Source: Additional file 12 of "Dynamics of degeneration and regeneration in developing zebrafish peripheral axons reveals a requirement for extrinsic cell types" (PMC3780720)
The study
The authors use a two-photon laser to cut the posterior lateral line (pLL) nerve in living, anaesthetised zebrafish larvae at about 3 days postfertilization. They film the axons afterwards and test what other cell types (Schwann cells, leukocytes, target hair cells) do in degeneration and regeneration.

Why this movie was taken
It shows a leo1 homozygous mutant, which does not develop neural crest derivatives, including myelinating glia. It is a genetic test alongside drug removal of Schwann cells. The stable neuroD::GFP transgene labels the pLL axons (shown in greyscale); other labelled cells in view are not identified in the caption. Single panel, 20X air objective, trunk region around the cut. The caption says one image every 20 min from 78 to 96 hours postfertilization; the file has only 27 frames, so the real frame spacing or the span covered is uncertain. No clock or scale bar is printed. The match rests on the file number; no label in the frames confirms the genotype.

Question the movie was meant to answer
How do the cut pLL axons behave over time after axotomy in a larva lacking these glia, and what paths does any new growth take?

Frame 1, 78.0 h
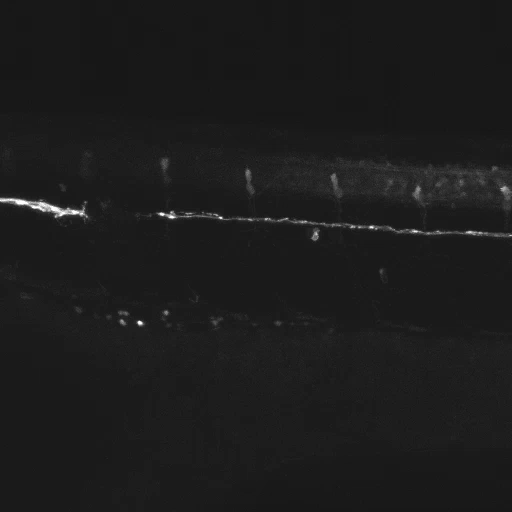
The posterior lateral line nerve carries sensory signals from hair cells in the trunk and tail to the brain. Its axons belong to neurons in a ganglion behind the ear, so everything tailward of the cut has lost its cell body. Such distal axons normally survive for some hours, then fragment (Wallerian degeneration), while the stump still joined to the ganglion regrows. Schwann cells normally ensheath this nerve; leo1 mutants lack these crest-derived glia, so the film asks whether degeneration, regrowth and pathfinding need them.

Here the nerve is already severed, leaving a gap of a little under one body segment. The headward stump is thick and strongly neuroD::GFP-positive, and its frayed tip bears short side processes, which could be early sprouts or torn axon ends. The tailward axons are thinner and uneven in brightness, with a faint, broken tip facing the cut, but they remain largely continuous, so wholesale fragmentation has not begun. No axon visibly bridges the gap.

Segmentally repeated cells above the nerve send thin processes down across it; they may be spinal or residual sensory neurons. The ventral cluster is probably gut or pancreatic endocrine cells, which are known to express neuroD.

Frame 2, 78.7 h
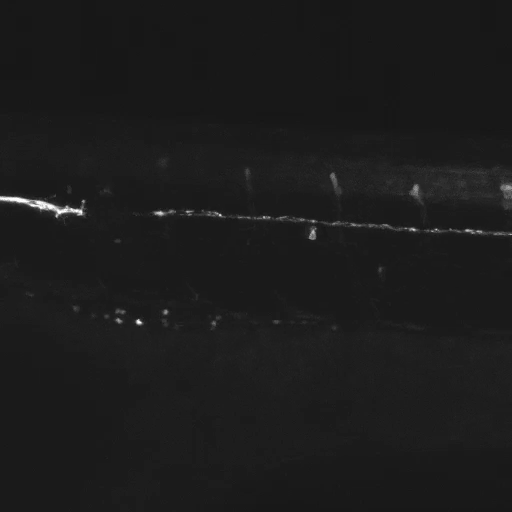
The tailward axons are starting to come apart. Strands just beyond the cut that were nearly continuous now break into short bright dashes, and the axons look more beaded farther tailward too. Beading together with small breaks fits early fragmentation. In other axotomy work, loss of survival factors supplied by the cell body, such as NMNAT2, activates SARM1, which depletes NAD+; calcium then enters and calpains cut the cytoskeleton. None of that is visible here. If the genotype is as stated, this early breakdown is proceeding without crest-derived glia. The segmental cells above have dimmed, so some focal drift is likely and could exaggerate the gaps, though the stump and ventral cells stay sharp.

The headward stump keeps its short side processes and the upright process at its tip, and it has not advanced into the gap. A thin new process has appeared on its dorsal side, a little behind the tip, so the axons still attached to their cell bodies are probably already beginning to sprout.

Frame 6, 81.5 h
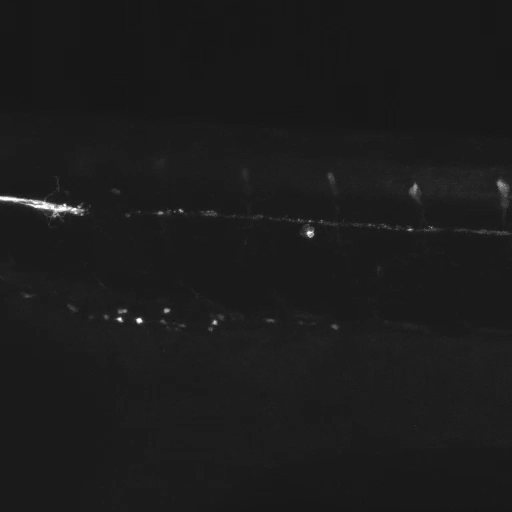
The severed axons are now well into Wallerian degeneration. Strands that were partly continuous have become rows of fine GFP-positive granules along most of the tailward nerve, and its signal has fallen to roughly a third of the starting level. Several segmental and ventral cells stay sharp or brighten, so focus alone does not explain the loss. The signal is lost at nearly the same time along the whole visible nerve, with no steady gradient away from the cut, although the stretch farthest tailward keeps the longest strands. In a bundle, individual axons breaking in different places would hide any wave travelling along each one. If the genotype is right, axons fragment without crest-derived glia, consistent with an axon-intrinsic program.

The headward axons are sprouting further. Fine, branched processes reach dorsally and ventrally from just behind the tip and change shape over the interval, so they are probably exploratory sprouts rather than torn ends. None crosses the gap.

Faint cell-sized bodies move around the wound: one hovers just dorsal to the gap, while another shifts quickly through the tissue ventral to it and is then lost. Such roaming suggests leukocytes, though no marker identifies them.

The small body just below the nerve stays in place and becomes rounder, with one bright part. It is probably a neuromast with neuroD::GFP-positive hair cells.

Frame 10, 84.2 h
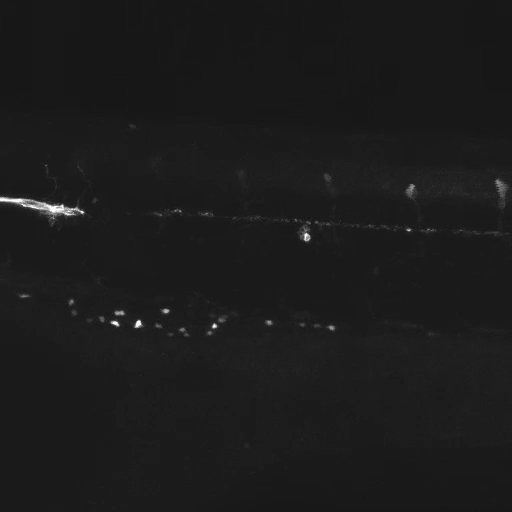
The axons still attached to the ganglion are exploring, but their growth is not directed across the cut. One dorsal sprout lengthens and bends headward, shortens into a branched tip, then extends again. A second emerges near the stump end and climbs dorsally, while the ventral sprouts pull back into a compact tuft. Such extension and retraction suggests growth cones, probably driven by actin and microtubule turnover, that find no stable path. Missing glial guidance could explain this, but one animal without a control cannot show it.

Tailward, degeneration is passing from fragmentation into slow clearance, as the granules dim a little further. The spot nearest the cut, which had crept headward of the other debris, is gone at the end of the interval just as a small faint body appears beside the stump. It may have been a moving cell or a mobile fragment, so its loss is not clear evidence of clearance.

The faint cell that hovered above the gap migrates dorsally, well out of the wound, as a leukocyte might. It is still out there when the body beside the stump appears, so at least two separate bodies are involved. No debris uptake is visible.

The structure below the nerve stays in place while a second, dimmer rounded part becomes distinct beside its bright one. This fits a cluster of hair cells in a neuromast better than a roaming leukocyte.

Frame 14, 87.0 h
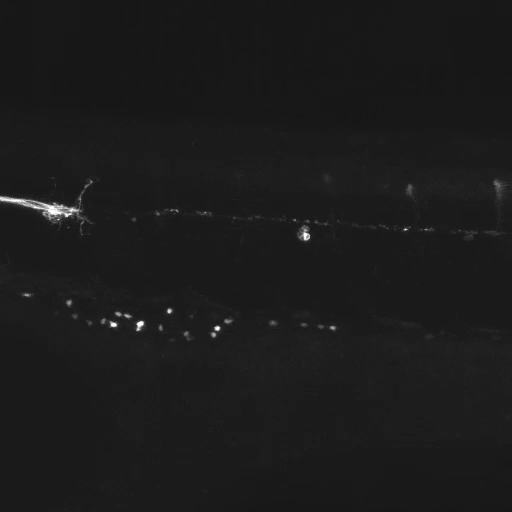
The headward axons are shifting their growth effort to the cut end itself. Ventral sprouts from just behind the tip re-extend and then collapse into a tuft, and the older, headward-bending dorsal sprout nearly disappears. The dorsal sprout at the tip instead thickens and branches, and a new ventral sprout forks, with one branch pointing tailward. The thickening suggests that more axons, or more cytoskeleton, are entering processes that persist. Growth is still mostly perpendicular to the nerve's old path, and nothing crosses the gap.

Clearance of the tailward axons is slow: the fine granules thin out, leaving separated clusters of debris.

A faint body leaves the side of the stump, and one then sits in the gap at the edge of the debris. It is probably the body seen beside the stump, not the cell that left dorsally, and it may be a leukocyte; engulfment is not resolved.

Two structures beneath the nerve look like sensory organs rather than phagocytes. The first stays in place, grows brighter and is now clearly lobed, as a neuromast gaining labelled hair cells would be. A second faint body appears in the same position relative to the nerve, farther tailward. In the same study's movie of a larva with hair cells labelled, newly differentiating hair cells first show up in just this way below a degenerating nerve, so new hair cells are the likeliest identity here.

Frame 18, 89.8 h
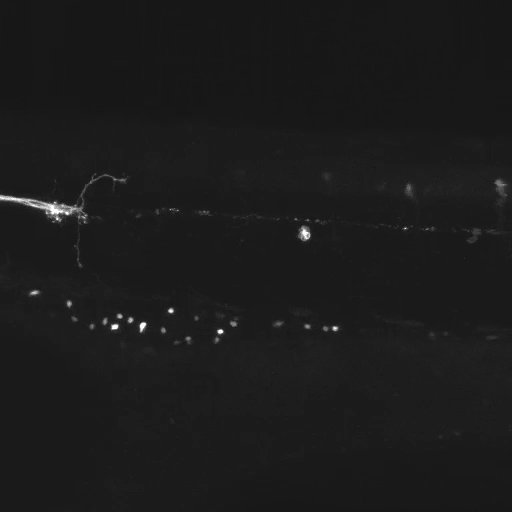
The regenerating axons have switched from brief probing to sustained elongation, but off the nerve's old route. The dorsal sprout at the cut end roughly doubles in length: its tip forks, the dorsal branch is lost, and the tailward branch persists, so it arches to run parallel to, but well above, the degenerating nerve. A ventral sprout meanwhile loses its tailward fork and grows steadily toward the gut, ending in a small swelling that is probably a growth cone. If the genotype is right, axons can elongate without crest-derived glia; the scattered routes fit missing guidance, though this animal alone cannot prove it. No axon reaches the tailward stump.

The faint body in the gap is mobile: it nears the headward stump, seems to dip ventrally, then returns to the debris. Such patrolling favours a leukocyte. Debris thins only slightly.

Farther tailward, the second faint body beneath the nerve brightens and resolves into two adjoining cell-sized bodies, the upper one touching the nerve. Zebrafish hair cells are known to arise as sister pairs from a dividing precursor, so this is probably a young hair-cell pair in a developing neuromast, although the division itself is not resolved. The first neuromast-like cluster brightens too, so the sensory organs apparently keep developing while their nerve supply is gone.

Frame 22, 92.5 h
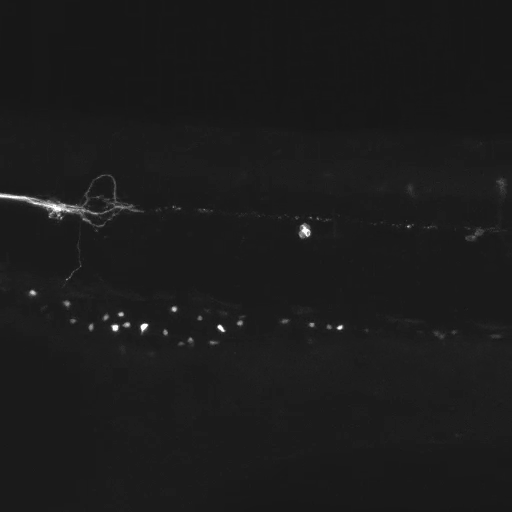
The regenerating axons have found the nerve's old route. Several new axons leave the cut end and enter the gap, advancing fastest early in the interval, while the dorsal arch turns down through a ventral side branch and loses its tailward tip. Arch and newer axons meet at nerve level, and their combined tip now lies close to the nearest debris of the degenerated nerve. Selective branch survival and axon-axon adhesion could produce this convergence; a remaining basal lamina or a cue from distal tissue could also attract them. If the genotype is right, crest-derived glia are not strictly needed to rejoin this path, even if their absence may make the search for it longer.

Guidance is still imperfect. The long ventral axon keeps growing but turns headward near the gut.

Tailward debris thins slightly, mostly nearest the gap. The possible leukocyte leaves the debris edge; a faint body appears briefly ventral to the gap and then farther ventral, perhaps the same cell departing.

The two neuromast-like clusters stay in place, and the younger pair brightens, as differentiating hair cells would. Ventrally, more neuroD::GFP-positive cells, probably gut endocrine cells, become visible farther tailward along the gut. Together these suggest that normal differentiation continues elsewhere in the larva while the nerve regrows.

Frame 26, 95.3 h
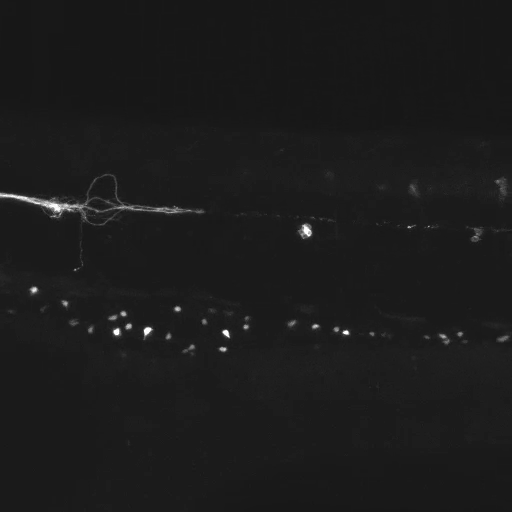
The regenerating axons have crossed the cut and are now growing tailward as a tight bundle along the old nerve path. They advance slowly until they reach the first bright debris, then about twice as fast over it in the second half of the interval. Across the gap they still splay into loops, including the persistent dorsal arch, but beyond the convergence point they run straight and closely parallel. This suggests that the uninjured path retains an adhesive or guiding substrate, perhaps basal lamina, with axon-axon adhesion holding followers to leaders. If the genotype is right, crest-derived glia are not required for this tracking, although unlabelled residual cells cannot be excluded.

The misrouted ventral axon has stopped extending: its headward tip retracts to a small end swelling and stalls, consistent with a lack of support there.

Debris vanishes where the axons pass and thins just ahead, but bright axons may mask it and no engulfment is visible.

The neuromast-like cluster and the probable young hair-cell pair farther tailward remain in place and labelled. If that identification is right, they are targets the bundle has not yet reached.

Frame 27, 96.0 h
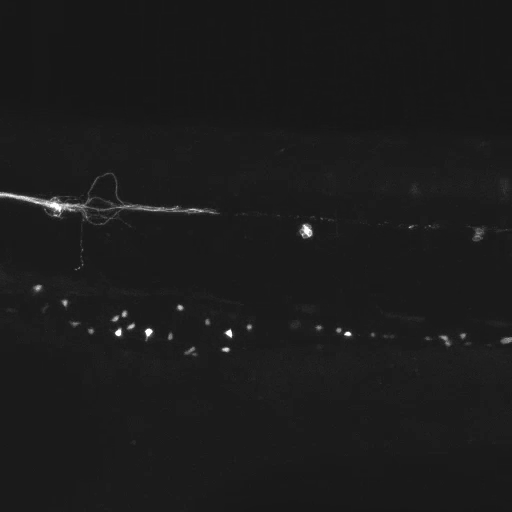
The regenerating axons keep extending as a tight bundle along the old nerve route, and their shared tip moves further tailward without branching off. The tip grows through a short stretch with no visible debris, while the granules beyond hold their position. Debris here was therefore lost before the axons arrived, so masking by bright axons cannot be the whole explanation; what cleared it is unresolved. Direct contact with visible fragments also seems unnecessary for guidance, which fits a persisting substrate such as basal lamina.

Exploration continues at the cut: a thin sprout now leaves the ventral loops, heading ventrally and tailward, and fibres curl around the stump. The misrouted ventral axon has not advanced and looks more beaded, perhaps from stalled transport or early pruning, though it remains attached.

The neuromast-like cluster and the probable young hair-cell pair stay in place, still ahead of the axons. If the genotype is right, degeneration and regrowth both proceeded without crest-derived glia, with guidance errors mostly around the gap; whether those errors exceed normal needs controls.

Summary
The posterior lateral line nerve depends on cell bodies in the headward ganglion, so cutting it creates a dying distal part and a surviving stump. All times are nominal. At 78.0 h the neuroD::GFP-labelled distal axons were severed but largely continuous. Breaks appeared by 78.7 h, and by 81.5 h most of the nerve was granular and its signal had fallen to about a third, at nearly the same time along the visible length. Debris then thinned slowly, and some remained at 96.0 h.

The stump put out a first thin sprout by 78.7 h. Until about 87 h its sprouts extended and retracted without crossing the gap, as exploring growth cones would. They then elongated along scattered routes, including a dorsal arch and a long ventral axon. By 92.5 h, several axons had converged near the first debris at nerve level. They then grew tailward as a compact bundle, advancing nearly another body segment by 96.0 h. The ventral axon turned headward, shortened and became beaded. No reinnervation of a target was seen.

If the field is about 500 µm wide, as in sister movies with this objective, the bundle's last advance is about 0.35 µm/min on the printed times but about 0.75 µm/min at the caption's 20 min per image. Published regrowth here is about 0.8 µm/min with or without Schwann cells [PMC4214607], so the file may cover nearer 9 h than 18 h.

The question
In this larva, the distal axons fragmented, and the stump axons sprouted, wandered around the gap and regrew along the old nerve path. The movie answers the descriptive question clearly: 78.0 and 81.5 h show degeneration, 87.0 h off-path sprouting, 92.5 h convergence, and 96.0 h tracking of the old route with one axon still misrouted. It answers the role of glia only partly. If the genotype is right, crest-derived glia are not strictly required for degeneration, regrowth or rejoining the path. In the same study's movie of one labelled axon in a larva not described as lacking glia, the axon crosses its gap almost straight, without such wandering; other work finds that regrowing axons stray when Schwann cells are missing [PMC4214607, PMC4457030]. The wandering here therefore fits missing glia, but one axon is not a matched control. Glial absence is not shown either. Segmental cells with ventral processes lie where a sister movie of another larva has similar cells; if they are dorsal root ganglion neurons, which come from neural crest, crest loss here is incomplete. They could also be spinal neurons.

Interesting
1. Two structures beneath the nerve, about two segments apart, are probably neuromasts. The first brightens roughly twofold; the second appears as one faint body and becomes a pair, just as new hair cells do in the study's movie of hair-cell-labelled larvae. So hair cells probably keep differentiating without their nerve. Glial loss is known to cause early extra neuromasts [PMC4823859, PMC4457030], but new ones also appear in that comparison larva, so this pair need not be extra. Confidence: high that they are not phagocytes, moderate for extra neuromasts being undecidable here. Test with hair-cell markers in mutants and siblings.

2. Axons splay in the gap but run tightly together on the old path. Interneuromast cells, which are not crest-derived, or basal lamina could supply the substrate. Confidence: high for the pattern, low for the cause. Test by labelling both, then ablating interneuromast cells ahead of the axons.

3. Debris disappeared from one stretch before axons arrived, with no labelled phagocyte visibly engulfing it. Faint bodies roam the wound early on and may be leukocytes; elsewhere macrophages reach cut lateral line nerves even without Schwann cells [PMC6992705], and larval skin cells engulf axon debris [PMC10110399]. GFP fading is another possibility. Confidence: moderate for the loss, low for the mechanism. Test with membrane and phagosome reporters in each cell type, plus macrophage depletion.

